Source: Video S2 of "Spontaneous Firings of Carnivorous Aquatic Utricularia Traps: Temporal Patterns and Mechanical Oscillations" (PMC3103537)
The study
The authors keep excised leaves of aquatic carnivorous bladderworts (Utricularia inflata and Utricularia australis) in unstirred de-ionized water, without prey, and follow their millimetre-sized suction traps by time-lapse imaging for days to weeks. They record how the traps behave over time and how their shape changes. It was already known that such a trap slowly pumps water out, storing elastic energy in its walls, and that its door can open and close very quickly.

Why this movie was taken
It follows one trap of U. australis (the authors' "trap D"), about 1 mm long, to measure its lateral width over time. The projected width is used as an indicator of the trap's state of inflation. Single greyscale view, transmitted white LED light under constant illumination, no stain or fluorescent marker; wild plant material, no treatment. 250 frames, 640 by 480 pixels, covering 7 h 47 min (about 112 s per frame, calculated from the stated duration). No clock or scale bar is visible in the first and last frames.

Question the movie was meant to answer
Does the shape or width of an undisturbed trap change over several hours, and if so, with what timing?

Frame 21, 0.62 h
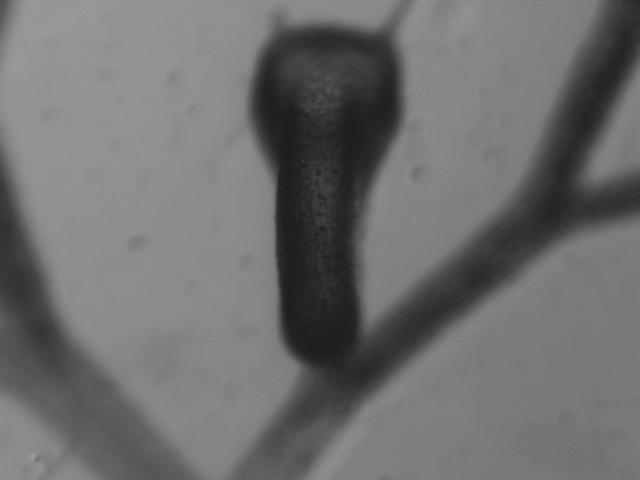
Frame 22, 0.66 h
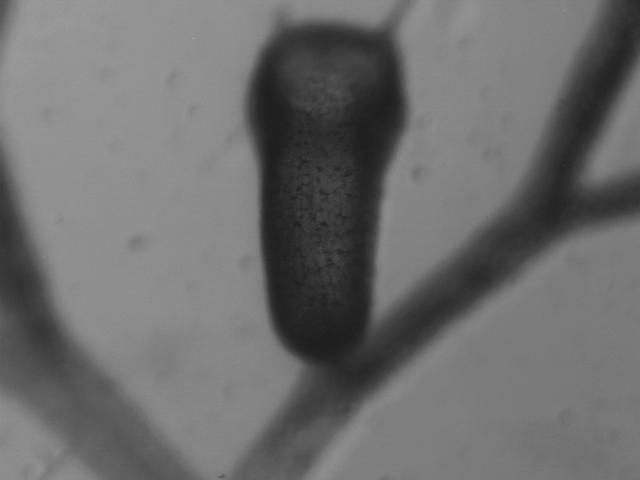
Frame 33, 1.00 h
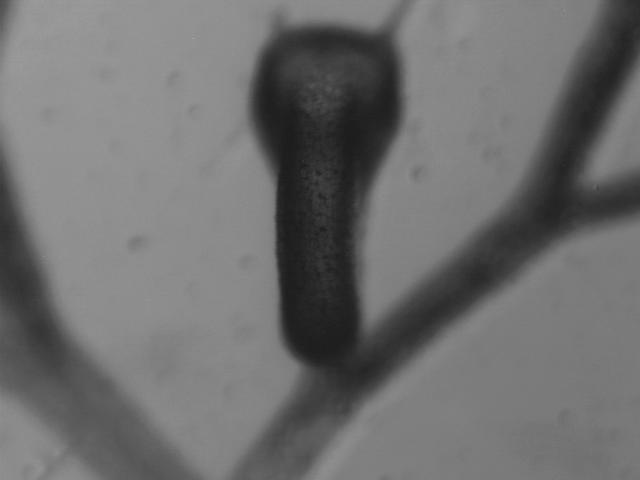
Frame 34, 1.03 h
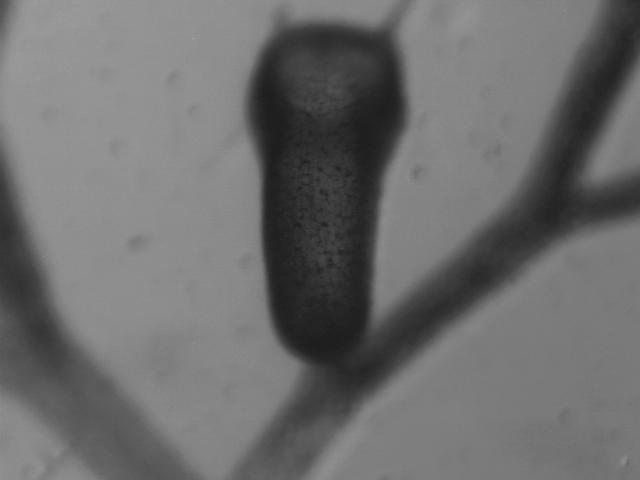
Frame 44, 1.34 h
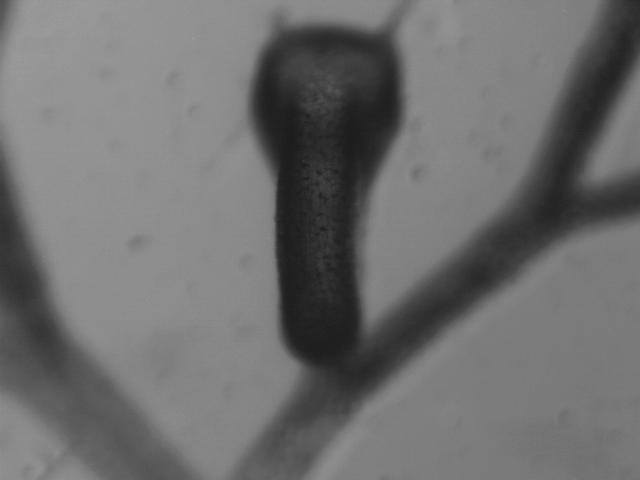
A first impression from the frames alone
Trap fires while still narrowing in a burst, yet holds for hours at an equal or narrower width. Just before burst firings (frames 21, 33, 44, 174, 185, 196) the body is still narrowing. During the long hold (about frames 65 to 163) it is at least as narrow and does not fire. If width tracks suction, the door's buckling point must be lower shortly after a firing and higher later. Inference: the door may reseat less stably after each firing and then creep into a safer shape, a short mechanical memory. Alternatively width and suction are not tied one to one, because viscoelastic walls resist more during fast bending than after creeping.

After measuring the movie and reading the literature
Plant trap fires early, then holds narrower
In both bursts of one bladderwort trap it fired while still narrowing, yet afterwards it sat narrower for hours without firing; the authors plot this and already propose that the door opens more easily for a while after a firing, and slow give in the trap walls remains an untested alternative.

A bladderwort trap pumps water out, its walls bend inward, and its door buckles when suction is high enough. If width simply reports suction, a trap should fire at a fixed width. This one does not. In 2 of 2 bursts, 6 of 6 within-burst firings happen at 84.4-86.6 px while the body still narrows by 0.5-1.4 px per frame. Afterwards the trap passes those widths without firing and creeps on, to 82.1 px before the second burst and 84.3 px when the movie ends. Noise is 0.09 px. Even allowing one unseen frame of narrowing, each hold ends 0.8-2.4 px narrower than its own burst, and area and rows agree. The observation is confirmed for this one trap; small rotation is not excluded.

No mechanism can be tested directly: pressure was not measured and the door is unresolved. The first reader's inference, a door easier to open soon after firing, is already published. Fig. 9 plots this movie, and the authors propose a buckling threshold lowered for about 1.7 h, supported by 53 bursts from 6 traps. A later review suggests variable seating of the door edge. In Video S1, 1 of 6 usable traps shows a close pair of firings, with smaller steps (0.78, 0.79 against 1.03-1.19), which favours a lower threshold there.

The alternative, creeping walls, has mixed support. The first refill after a hold is lower and first narrows more slowly, in 2 of 2 holds, as recovering walls would do. A simple creep model nearly equalises all firings. But only 19 of 650 parameter sets keep every hold frame below the burst firings, margins are at most 0.37 units, a model trained on either burst fails on the first hold, and some good-fitting sets wrongly place frames 1-9 above the firing level. It also does not time the firings that end a hold. It remains possible, not established.

One extra feature is seen in 2 of 2 bursts: the last reset is slower, 10.5 min against 8.8-9.0 and 12.3 against 9.2-9.6, though only slightly in one body row of the first burst. It did not repeat in Video S1 trap c, whose second reset was faster. The paper calls deflation time constant for a trap, but its own spread for trap D is 19%. Its cause, and whether it ends the burst, are untested.

The observation and the door-memory reading are therefore the source paper's own. What is left is a question: do threshold recovery, wall creep or both uncouple width from firing? Simultaneous pressure and width would answer it.

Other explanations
1. Creeping (viscoelastic) walls, so that suction depends on width history, with a roughly fixed threshold: about 35%. For: a one-mode model reduces the spread at eight firings from 2.1 to 0.2 units, and the spread of the refilled state, not fitted, from 2.2 to 0.95; first refill after a hold is lower and first narrows more slowly in 2 of 2 holds. Against: only 19 of 650 parameter sets keep all hold frames below the burst firings, by at most 0.37 units of a stroke of tens; the much-used set (drift 0.01, tau 5, creep 0.4) puts 9 of 9 frames in 1-9, and 1 of 102 in 61-162, above the lowest burst firing; sets trained on either burst alone fail, with first-hold frames exceeding burst-1 firings by 1.1-1.3; separating sets put hold-end firings (frames 10, 163) below the burst level, so these need chance or another trigger; moving the hold firing to a random hold frame fits nearly as well (median 0.010 against 0.006).
2. Only pump or leak changes at the end of a burst: under 10% alone. For: slow last reset, 2 of 2 bursts in trap D. Against: the body later becomes narrower still without firing; not repeated in trap c.
3. Rotation or growth artefact: about 5%. For: 2-4 px baseline shift over hours. Against: crossing within about 0.5-1 h of each burst, in both bursts, all rows and area.
4. Purely random threshold at each firing: under 5%; burst intervals are 11, 12, 11 and 11, 11, 11 frames.

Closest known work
PMC3103537 (opened), nearest: same movie, same trace, same idea of a threshold transiently lowered after firing; differs in assuming linear walls and one deflation time. PMC4717191 (passages opened): bursts probably caused by variable position of the door edge on its seal after each firing, needing a different critical underpressure; essentially the reseating idea. Left as new: the slower last reset (2 of 2 bursts, one trap) and the lower refill after a hold (2 of 2), neither with a tested cause. PMC5431978 and PMC5608911 were seen in searches only, not opened.

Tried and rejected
Fixed width threshold: rejected. Missed narrowing between frames: rejected by bounds. Door-end shape difference at matched width: none beyond small edge shifts at this resolution. Creep model as a sufficient explanation: not established, hold-out failed both ways. Slower last reset as a general feature of bursts: not repeated in trap c. Linear drift alone: firing spread still 1.8. Rows 330 and 350 discarded because the stalk contaminates them. Video S1 traps b and h gave unreliable signals; i and j one detected firing each.

